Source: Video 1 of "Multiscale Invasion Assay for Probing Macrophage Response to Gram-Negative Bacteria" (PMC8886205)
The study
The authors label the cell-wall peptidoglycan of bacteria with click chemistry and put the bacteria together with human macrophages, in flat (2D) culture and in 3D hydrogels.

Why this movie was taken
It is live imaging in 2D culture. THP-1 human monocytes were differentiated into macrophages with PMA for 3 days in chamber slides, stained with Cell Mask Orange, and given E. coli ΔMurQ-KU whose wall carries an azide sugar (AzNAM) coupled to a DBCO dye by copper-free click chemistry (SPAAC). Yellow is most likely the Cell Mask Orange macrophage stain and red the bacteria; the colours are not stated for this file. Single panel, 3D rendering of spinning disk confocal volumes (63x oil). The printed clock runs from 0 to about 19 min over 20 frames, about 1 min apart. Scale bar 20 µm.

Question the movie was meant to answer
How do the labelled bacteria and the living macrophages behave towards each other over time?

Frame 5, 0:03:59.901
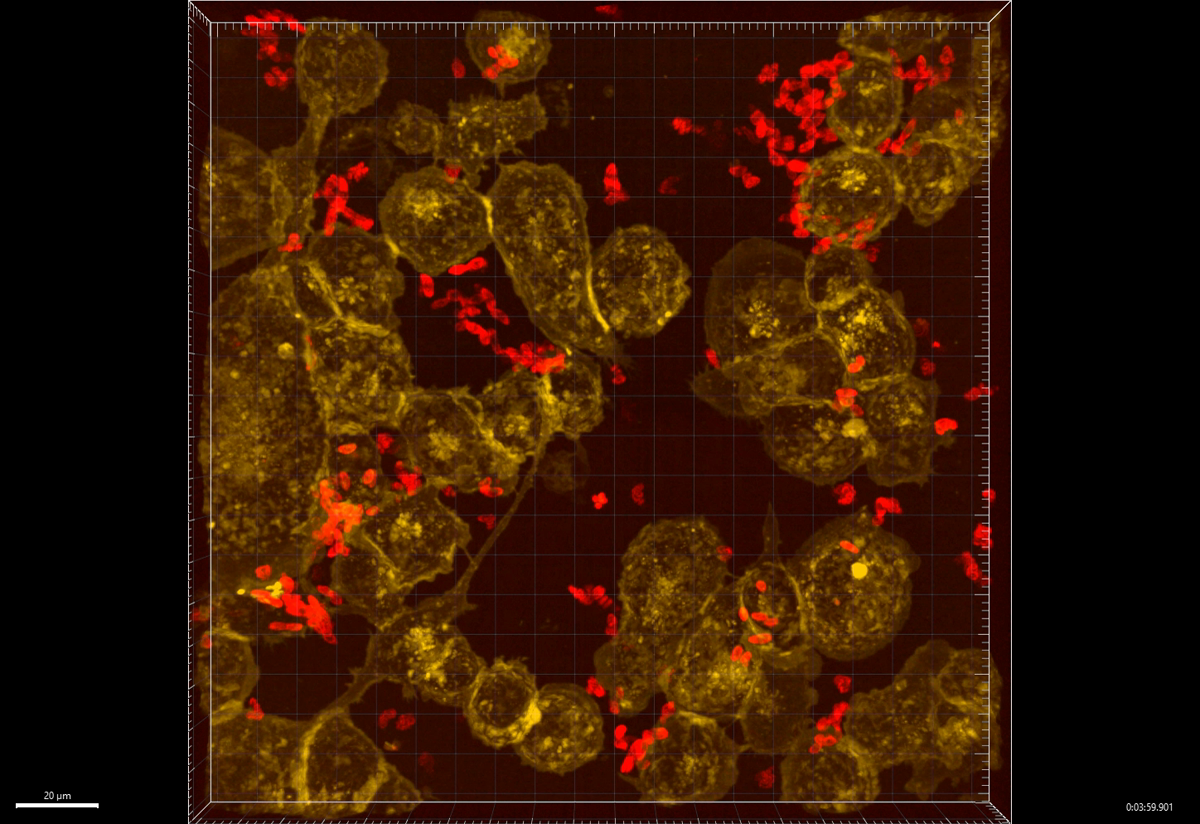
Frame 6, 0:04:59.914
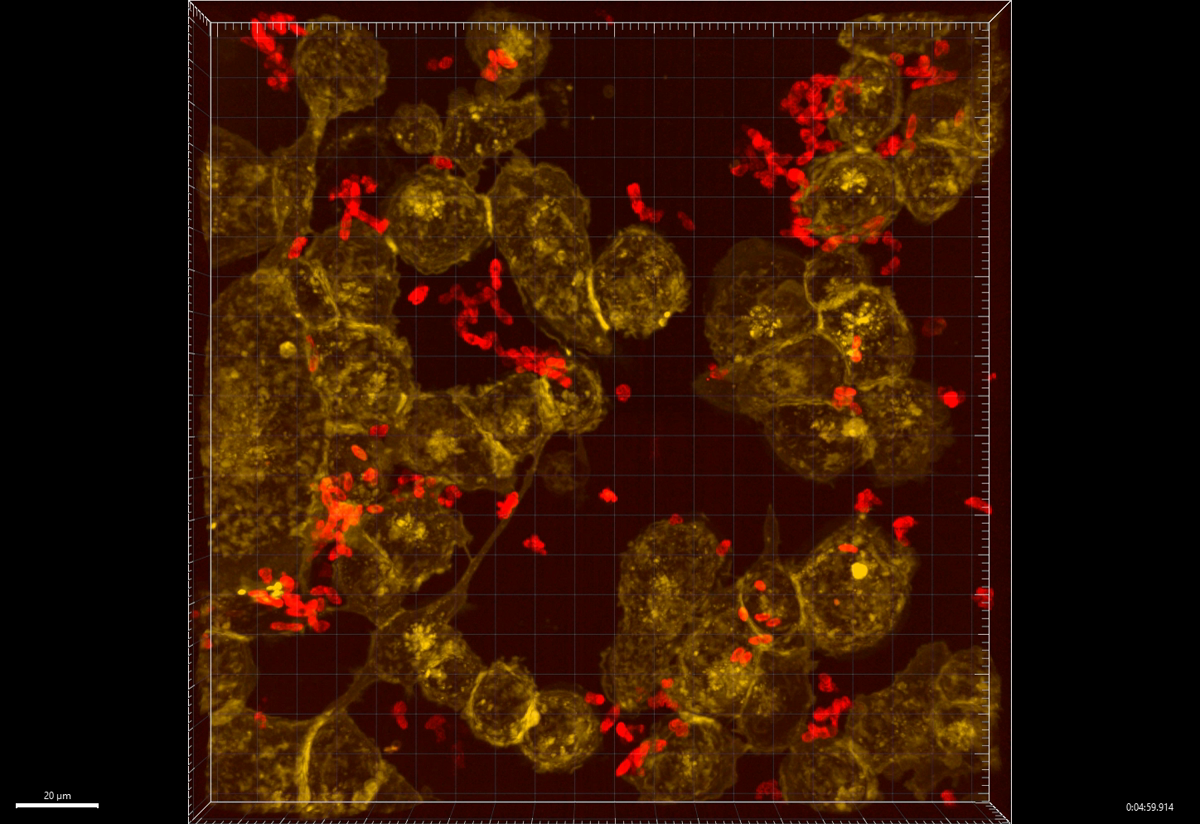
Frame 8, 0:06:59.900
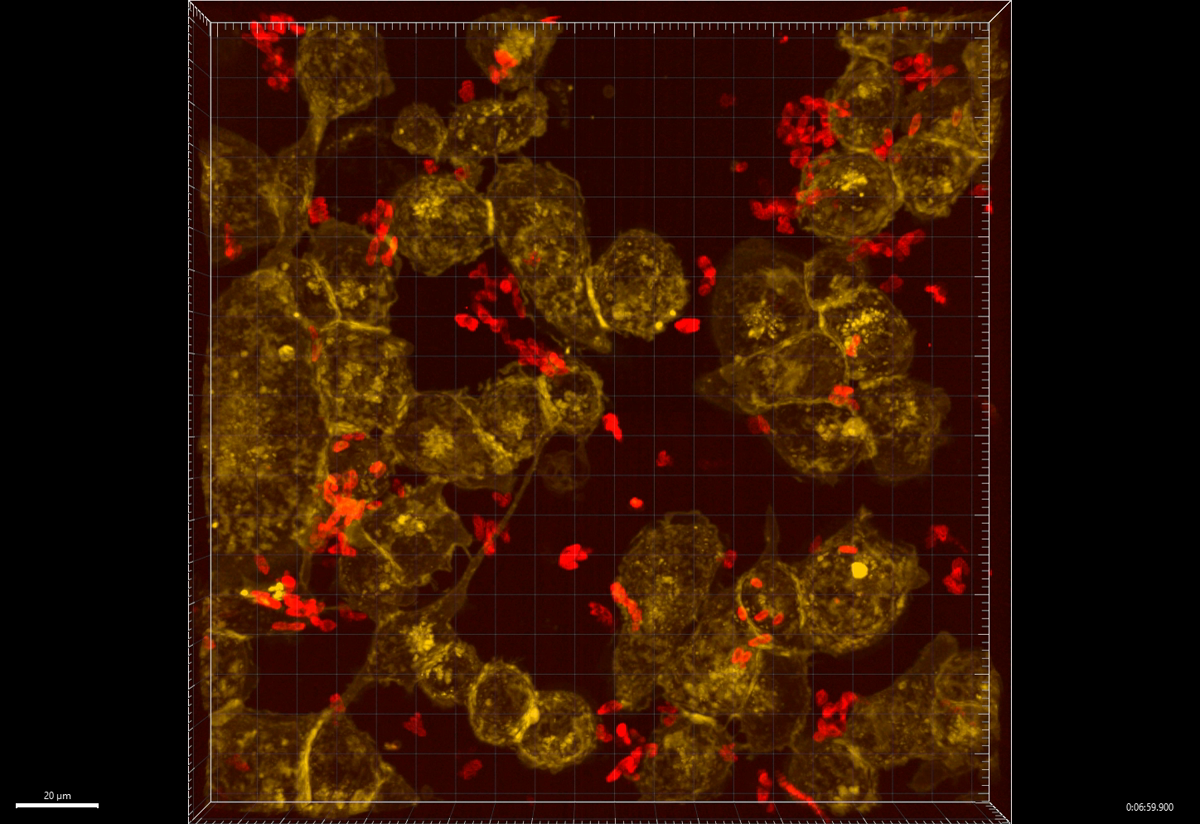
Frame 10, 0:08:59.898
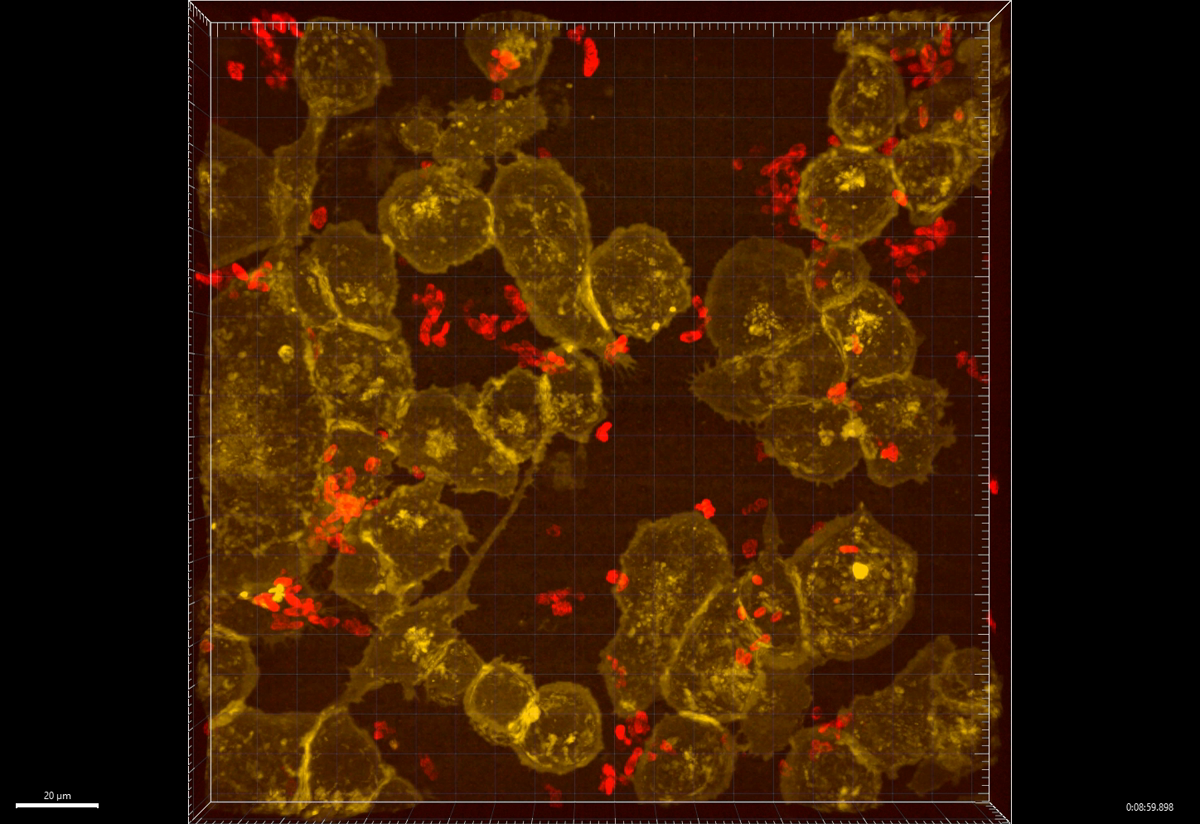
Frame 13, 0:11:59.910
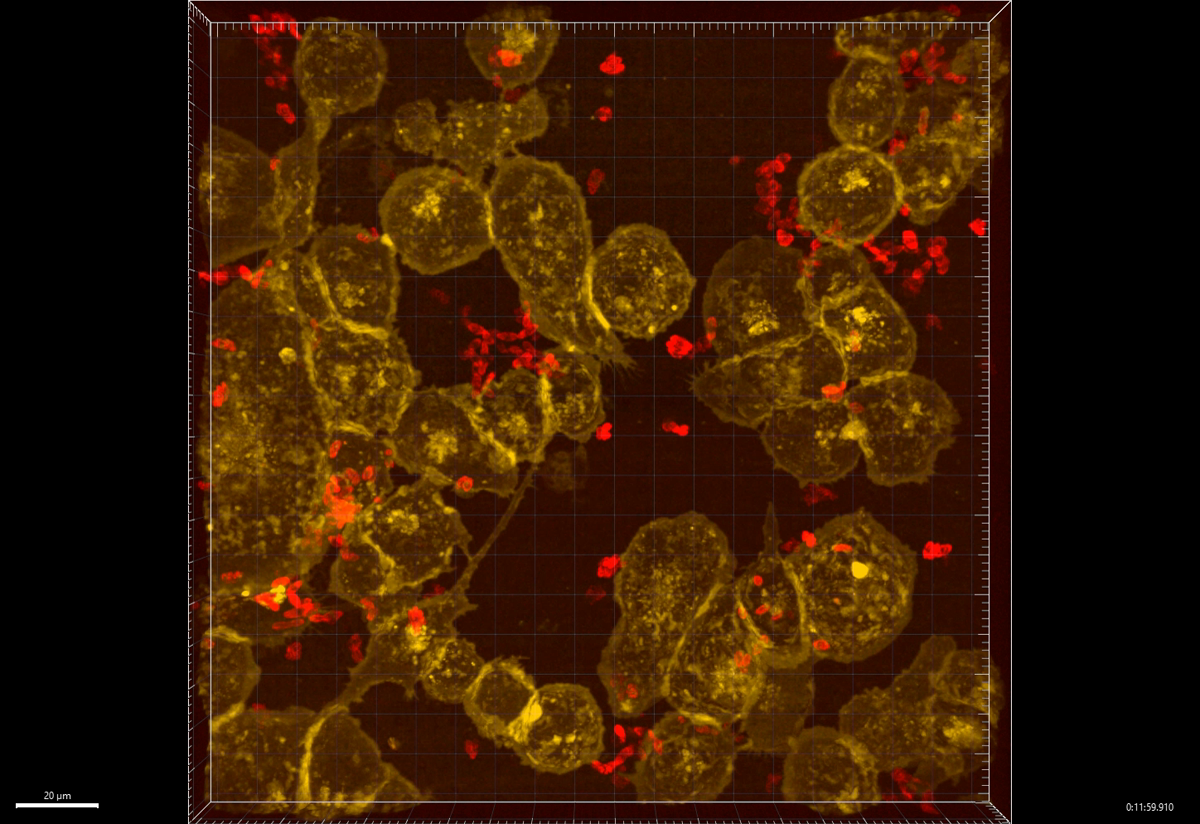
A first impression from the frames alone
One rod pair is carried inward in about a minute, stops among the puncta and then loses most of its wall signal. Seen: the pair bends at frame 5, lies nearly 4 µm further in at frame 6, stays beside the puncta, shows hollow outlines, and is barely visible by frames 17-20. Rods left at the same seam stay much clearer, so uniform bleaching alone does not explain the fade. Inference: this fits capture, inward transport and loss of labelled peptidoglycan in an enzyme-rich compartment. If so, wall loss begins within minutes, faster than one might expect for a click-labelled wall. Alternatives are dye quenching, a move in depth, masking by bright membrane, or transport on the outer surface.

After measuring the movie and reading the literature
Bacterial pair pulled inward; cause of fading unresolved
One joined pair of dye-labelled E. coli jumps almost 4 µm towards the centre of a macrophage in one minute and stays there, but its later fading is at the fast end of fading seen in other bacteria, including one clump outside cells, so it cannot be taken as digestion of the wall.

Untested first: no depth data, outside-only stain, lysosome marker or bleaching control is available, and the fading controls disagree among themselves.

Macrophages swallow bacteria and haul the phagosome towards vesicles near the cell centre. The first reader proposed that this movie shows that journey and then loss of the wall within minutes.

The journey is seen, in 1 of 1 pair in one field. Two end-to-end rods creep at under 1 µm/min, bend at their junction, jump 3.75 µm in one minute and settle beside bright puncta, 7.9 µm from the start. Drift was negligible. Video2 is a closer view of the same event, not a repeat. Vesicles crowd round the rods, and Figure 5A shows that rods in this assay can be inside a cell beside its dense centre. That this pair was inside, and carried by motors, is inferred.

The fade is seen too; its cause is untested. The pair's brightest pixels fall to 0.43. Of 11 other objects, 3 fade similarly: a lone rod away from the puncta (0.42), a clump plainly on open substrate (0.45-0.47) and a rod over another cell (0.49). Eight fade less (0.69-0.97), though many are dense or clipped; the seam cluster reads 0.72 by peak and 0.48 by sum. Tracking every steady object put the pair second fastest of 22 segments by both measures. Among 9 little-clipped segments over cells it was the fastest in peak, at 0.065/min, with the next at 0.062 and 0.061. So the pair is at the fast end of a spread, not apart from it.

Yellow masking alone hides 22-36% of the pair's summed signal, and newly arrived bacteria stay bright while settled ones dim, as light exposure would give. Against this, the pair loses about 36% of its summed signal between frames 5 and 7, the seam cluster about 8%; rotation, clipping and overlap coincide with that drop. Hollow outlines are no sign of digestion: seam rods show them at frame 1.

I put bleaching plus masking at about 60% and early wall loss at about 15%. The paper reports engulfment within five minutes, but the passages and Figures 2 and 5 hold no track or fading curve. Inward transport of bead phagosomes at similar order of speed is published, with its link to degradation. What is left is one further example of a known event, plus a fade that only raw stacks with unclipped single-rod controls could explain.

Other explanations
Rapid loss of labelled wall among the puncta, about 15%. For: extra early drop and fast-end fading. Against: 3 of 11 other objects, one of them clearly outside cells, fade as much by peak; the drop coincides with rotation, less clipping and yellow overlap; outlines persist to frame 20. Enzyme action untested.
Acid or oxidant dye quenching, about 10%. For: could act within minutes (general knowledge). Against: not needed beyond masking; the dye of the movie is unclear (637 nm in Methods, DBCO-488 in the Figure 5A caption).
Move in depth or refocus as main cause, about 15%. For: field-wide change at frame 10, no depth data. Against: gradual decline over many frames.
Transport on the outer surface, about 20% (the alternative to capture). For: no depth data. Against: retention among vesicles, Figure 5A.
Drift or splice for the jump: rejected, 0.4 px or less.

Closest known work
Nearest: PMC5719076 (opened by passages): phagosomes carried towards the nucleus in macrophages at a mean instantaneous 1.9-2.5 µm/min, with pauses. Same: inward run, similar order of speed, pause. Differs: beads of 1-3 µm, many tracks. Left as new: only one more example, with a labelled E. coli pair that bends first.
PMC8886205 (source, opened by passages): same event type, engulfment within 5 min; no kinetics.
PMC9512794 (opened by passages): faster inward motion goes with faster lysosome fusion and degradation; real degradation sensors rather than a fading dye.
PMC4752818 (opened by passages): dynein drives late phagosomes; beads, mainly Dictyostelium.
PMC3972680 (opened by passages): E. coli in Rab7 phagosomes at 15-45 min and Lamp1 phagolysosomes at 45 min in fly hemocytes.
PMC1839167 (search opening only): Listeria degraded in macrophage phagosomes.
My searches did not find single-bacterium timing of click-labelled wall loss; they were few.

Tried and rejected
Drift or splice as cause of the jump. Second movie as a repeat: same field. Hollow outline as a sign of digestion: present at frame 1. Seam cluster as a fair bleaching control: overlapping, partly clipped, shifting. Masking as sole cause: 22-36% of summed excess only. Uniform bleaching: rejected as measured, rates differ widely. My first draft counted the open-substrate clump as two; its windows overlap, so it is one. Automatic tracking in Video2 gave too few little-clipped controls to use (2 segments, one of them part of the pair).

